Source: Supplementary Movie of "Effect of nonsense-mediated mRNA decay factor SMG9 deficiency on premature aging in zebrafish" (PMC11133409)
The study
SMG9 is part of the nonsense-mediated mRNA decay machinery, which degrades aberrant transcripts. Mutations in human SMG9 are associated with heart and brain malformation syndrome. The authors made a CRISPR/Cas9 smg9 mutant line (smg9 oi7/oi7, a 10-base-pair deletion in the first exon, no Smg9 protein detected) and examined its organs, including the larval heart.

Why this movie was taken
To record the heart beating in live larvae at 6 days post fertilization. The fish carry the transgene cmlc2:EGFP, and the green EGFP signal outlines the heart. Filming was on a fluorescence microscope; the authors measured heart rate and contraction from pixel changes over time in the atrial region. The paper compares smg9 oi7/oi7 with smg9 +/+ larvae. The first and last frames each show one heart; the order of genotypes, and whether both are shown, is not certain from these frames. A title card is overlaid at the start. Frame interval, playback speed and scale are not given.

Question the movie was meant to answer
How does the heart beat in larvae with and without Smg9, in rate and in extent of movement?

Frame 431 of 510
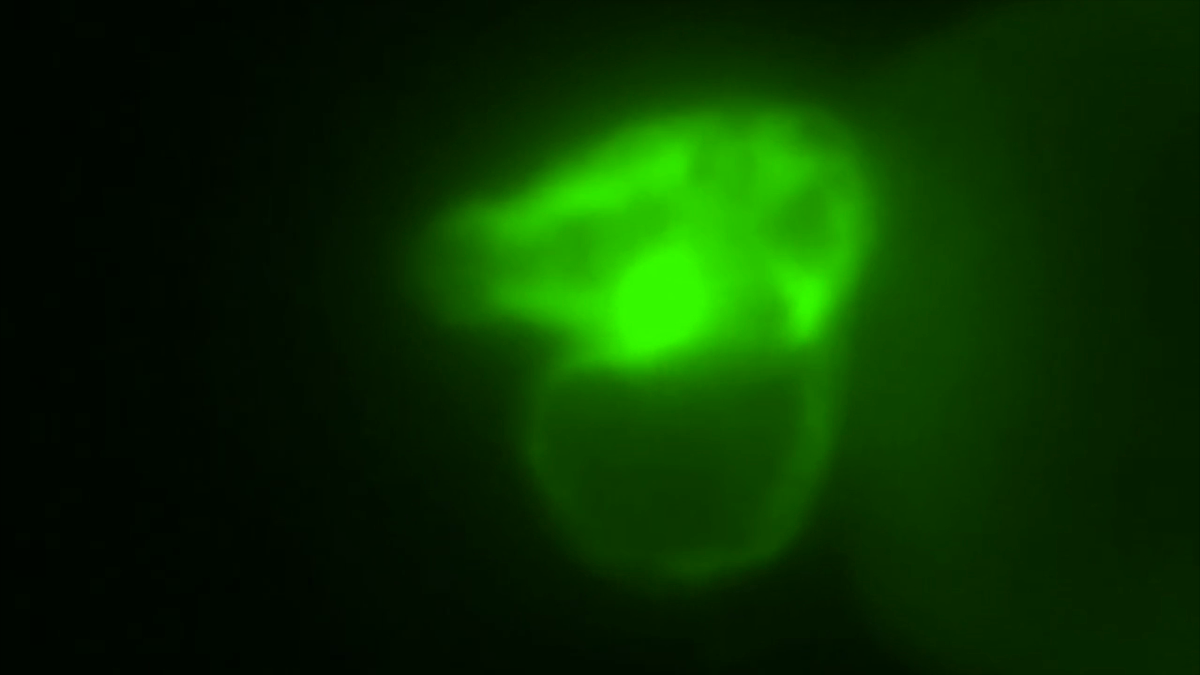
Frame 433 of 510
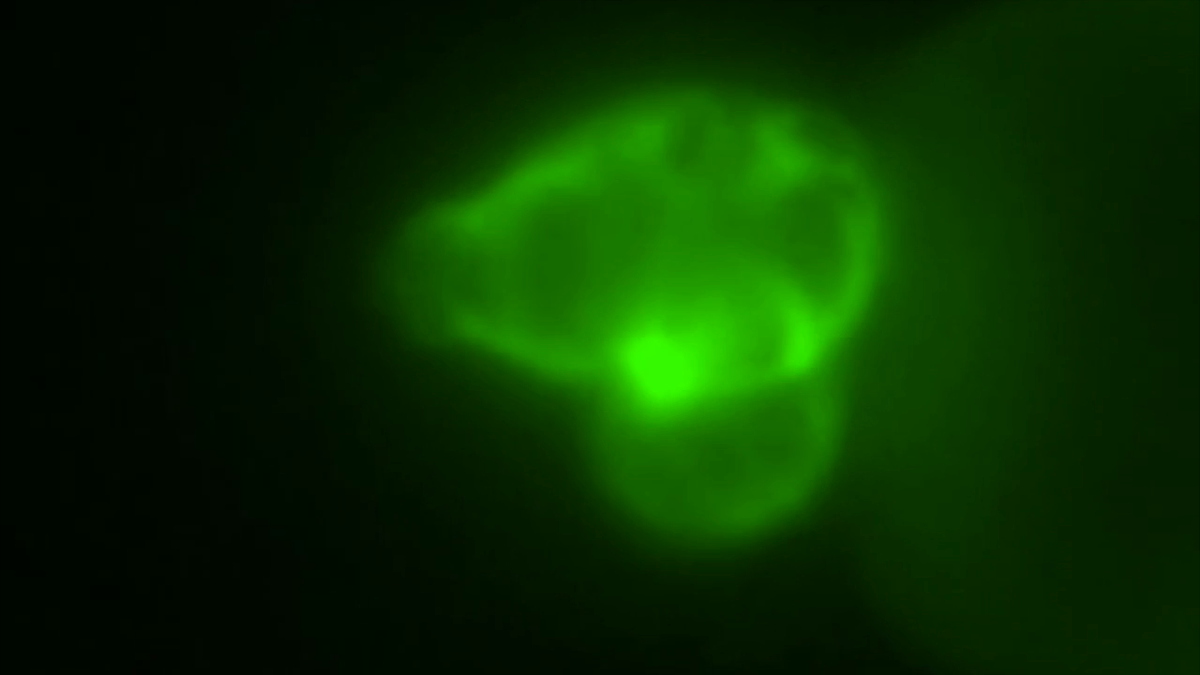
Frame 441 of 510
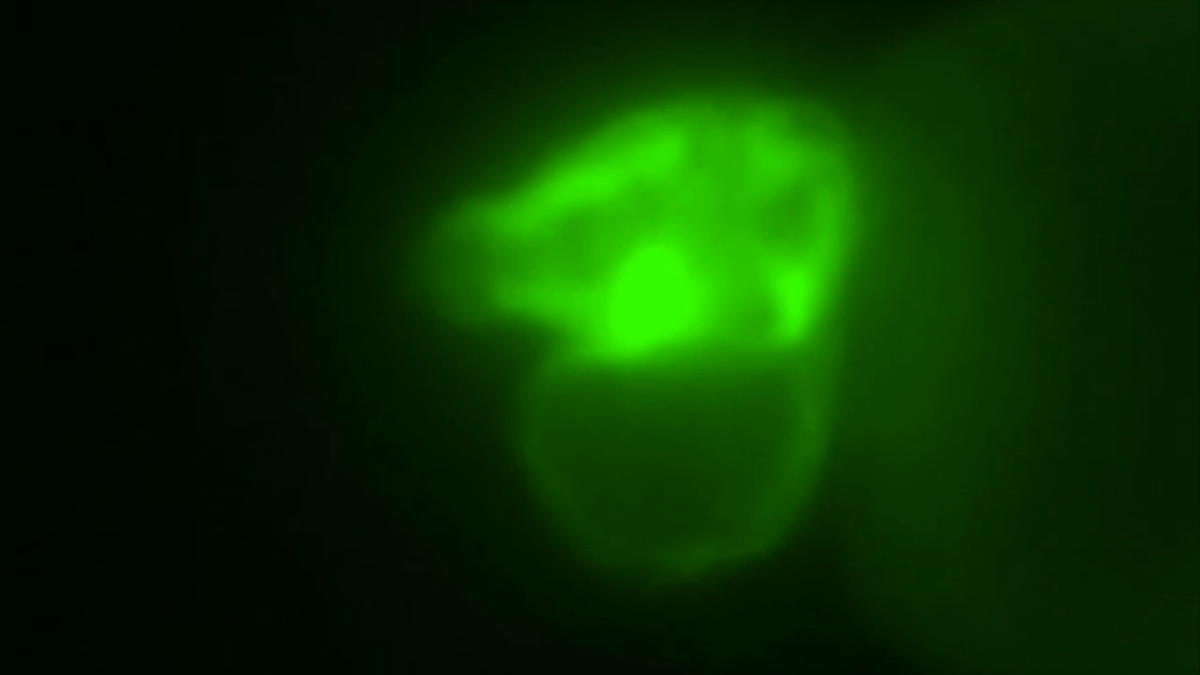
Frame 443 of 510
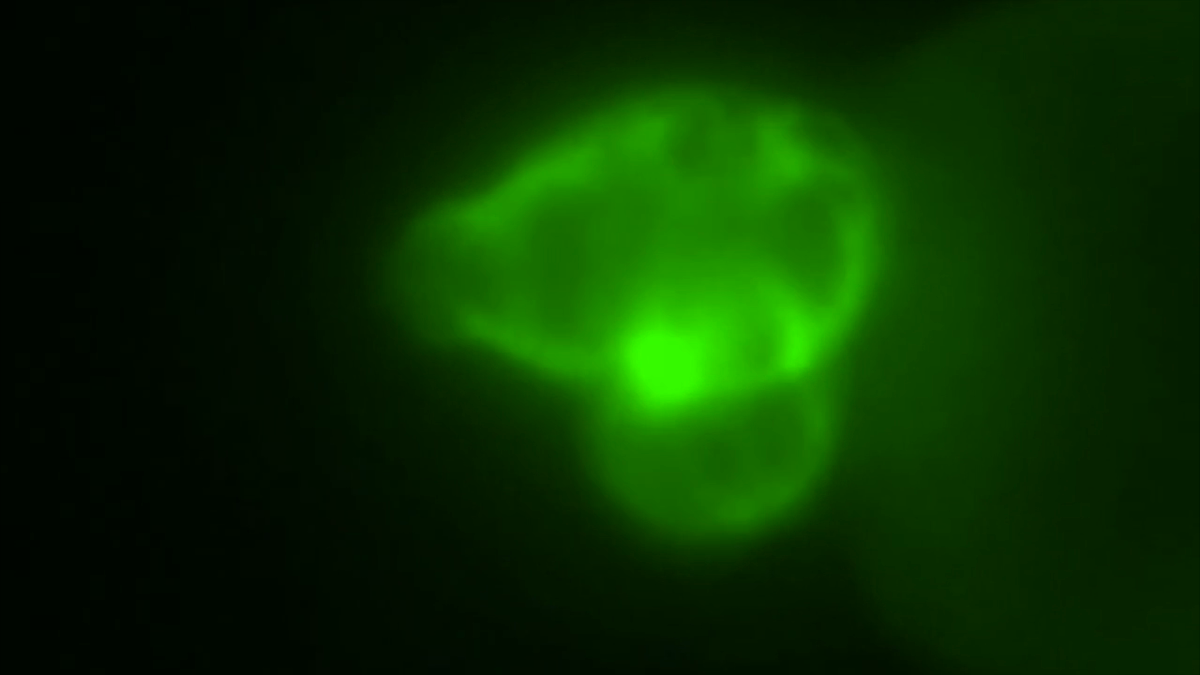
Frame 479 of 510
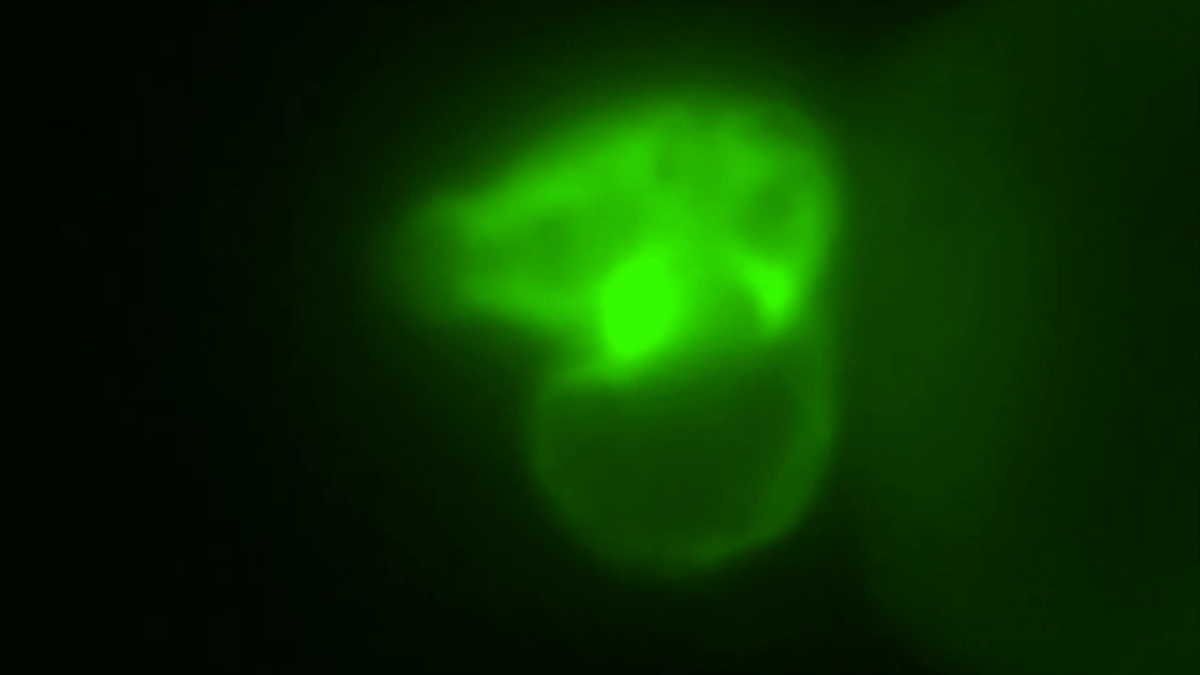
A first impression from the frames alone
The mutant atrium folds along what looks like the same crease from beat to beat, while the wild-type atrium refills as a smooth dome. Seen: just after atrial contraction (433), the mutant atrium becomes angular at 436, with a pointed far wall and oblique brighter strands across its face. At 494, about six beats later, the outline and strands look almost the same. Sampled wild-type refilling frames (137, 149, 175, 218, 247, 262) stay rounded. Inference: a slack membrane buckling at random should not fold the same way each time. A recurring crease suggests a fixed feature, such as a stiffer muscle band, an early pectinate-like ridge, a tether to the pericardium, or a patch that relaxes late. The junction is pulled away before the wall fills out, so inflow seems to lag behind the pull of the ventricle. This early slackness also argues weakly against a large ventricle-to-atrium backflow at that moment. One fish cannot tie it to Smg9.

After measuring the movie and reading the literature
Mutant fish atrium dents alike each beat
In the one smg9 mutant larva filmed, the thin atrial wall dents slightly at the same place just after it contracts in 11 of 12 beats; the one normal larva keeps a round outline but shows its own slanting line in 12 of 12 beats, so a repeating line is not peculiar to the mutant.

The first reader compared two mutant frames six beats apart and inferred a fixed crease in the mutant atrium against a smooth wild-type dome. All beats were examined.

Two results go against that reading. First, the wild-type atrium carries its own oblique line, from the left junction to the bottom, in 12 of 12 beats. A strand separate from the rim was found in 12 of 12 wild-type but 9 of 12 mutant beats, and phase-matched images repeat better in wild type. A recurring line is therefore not special to the mutant. Second, the junction rises ahead of the far wall in both fish, by about 36 pixels in the mutant and 26 in wild type, so the timing claim is true but not distinctive.

What survives is the outline. Two to four frames after each contraction the mutant outline turns angular and dents at the lower right. At one threshold the dent is 2.4-5.8 pixels deep at the same place in 11 of 12 beats; the wild-type measure is 1.3-2.3 pixels at scattered places in 12 of 12 beats. A higher threshold gives the usual place in 9 of 12. The average of twelve beats keeps the notch, and the video is not looped. The dent is small, about 2% of chamber length, and a curvature measure did not detect it.

The cause is untested. A heartbeat loads one thin wall the same way each cycle, so a plain slack wall would buckle in one place without any band, ridge or tether (inference). Inner ridges do form in the zebrafish atrium at this age (PMC11408654), and could guide the bend. Viewing angle could also explain part: the two larvae are turned differently, and a wild-type dent facing the camera would not show in outline. Atrial area could not be measured well enough to show late filling, and nothing tests backflow.

The paper does not mention a fold. Its text, Figs 2, 6 and 8, the review file and the supplement give sizes, histology, rates and pixel-change traces only. Searches, limited to openly licensed papers, found no description of a beat-locked atrial dent.

My judgement: a real, small, repeatable dent in one mutant larva, most likely a thin under-filled wall drawn in by the ventricle, with viewing angle contributing. Nothing here concerns mutants as a group. Siblings imaged in three dimensions at matched orientation would decide.

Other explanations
(1) Projection and orientation: wide-field overlap of front and back walls, the two larvae being turned differently against the yolk glow. For: oblique lines in both genotypes, on opposite sides (12 of 12 wild type, 9 of 12 mutant by the two-ridge test). Against: the outer outline itself dents only in the mutant (11 of 12), which overlap alone does not make; but a wild-type dent facing the camera would be hidden. About 25%. 
(2) Fixed anatomical line, such as a muscle band or inner ridge, about which the wall bends. For: fixed place; inner ridges are present at 124 hpf to 7 dpf (PMC11408654). Against: the strand fades as the wall stretches; no cells resolved. About 20%. 
(3) Tether to or contact with pericardium or yolk. For: the dent faces the yolk side. Against: no tether seen. About 7%. 
(4) Late-relaxing patch. Brightness cannot separate contraction from folding. About 3%. 
(5) Looped video: excluded. 
Tests that would separate these (3D imaging, blood cell tracking, siblings at matched angle) cannot be run on this file.

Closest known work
PMC11408654 (opened) is nearest: zebrafish atrial cardiomyocytes elongate along the heart's long axis from about 100 hpf and form inner ridges at 124 hpf to 7 dpf. Same chamber and age, tissue structure rather than motion; the passages read describe no crease during the beat. PMC10060984 (opened): injected volume dilates the atrium and raises stroke area at 48 hpf; opposite loading, no folding in the passages read. PMC5477525 and PMC7380006 (abstracts only): trabeculation; heart filling and emptying out of phase in human ventricular systole. Left as new: only the description of a small, beat-locked dent of the atrial outline in one mutant larva.

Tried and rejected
Radial outlines were too noisy against the yolk glow. Contour curvature and the late phases of a check failed where the lumen fell below threshold; a check found no deep mutant concavity at its threshold of 70 in frames +1 to +4 (mean minimum curvature -0.001 to -0.013, similar to wild type), which counts against a large dent. Its least reliable values come from clipped contour ends. Principal-component phase miscounted mutant beats (10.97 frames instead of 9.83); its ridge position residual was larger in the mutant (8.2 px) than in wild type (5.2 px). The first ridge search locked on the right rim; a check is only partly clean. In a check the depths at +5 with threshold 75 are inflated by the dim lumen and are not used. Nine literature searches found no beat-locked atrial fold.

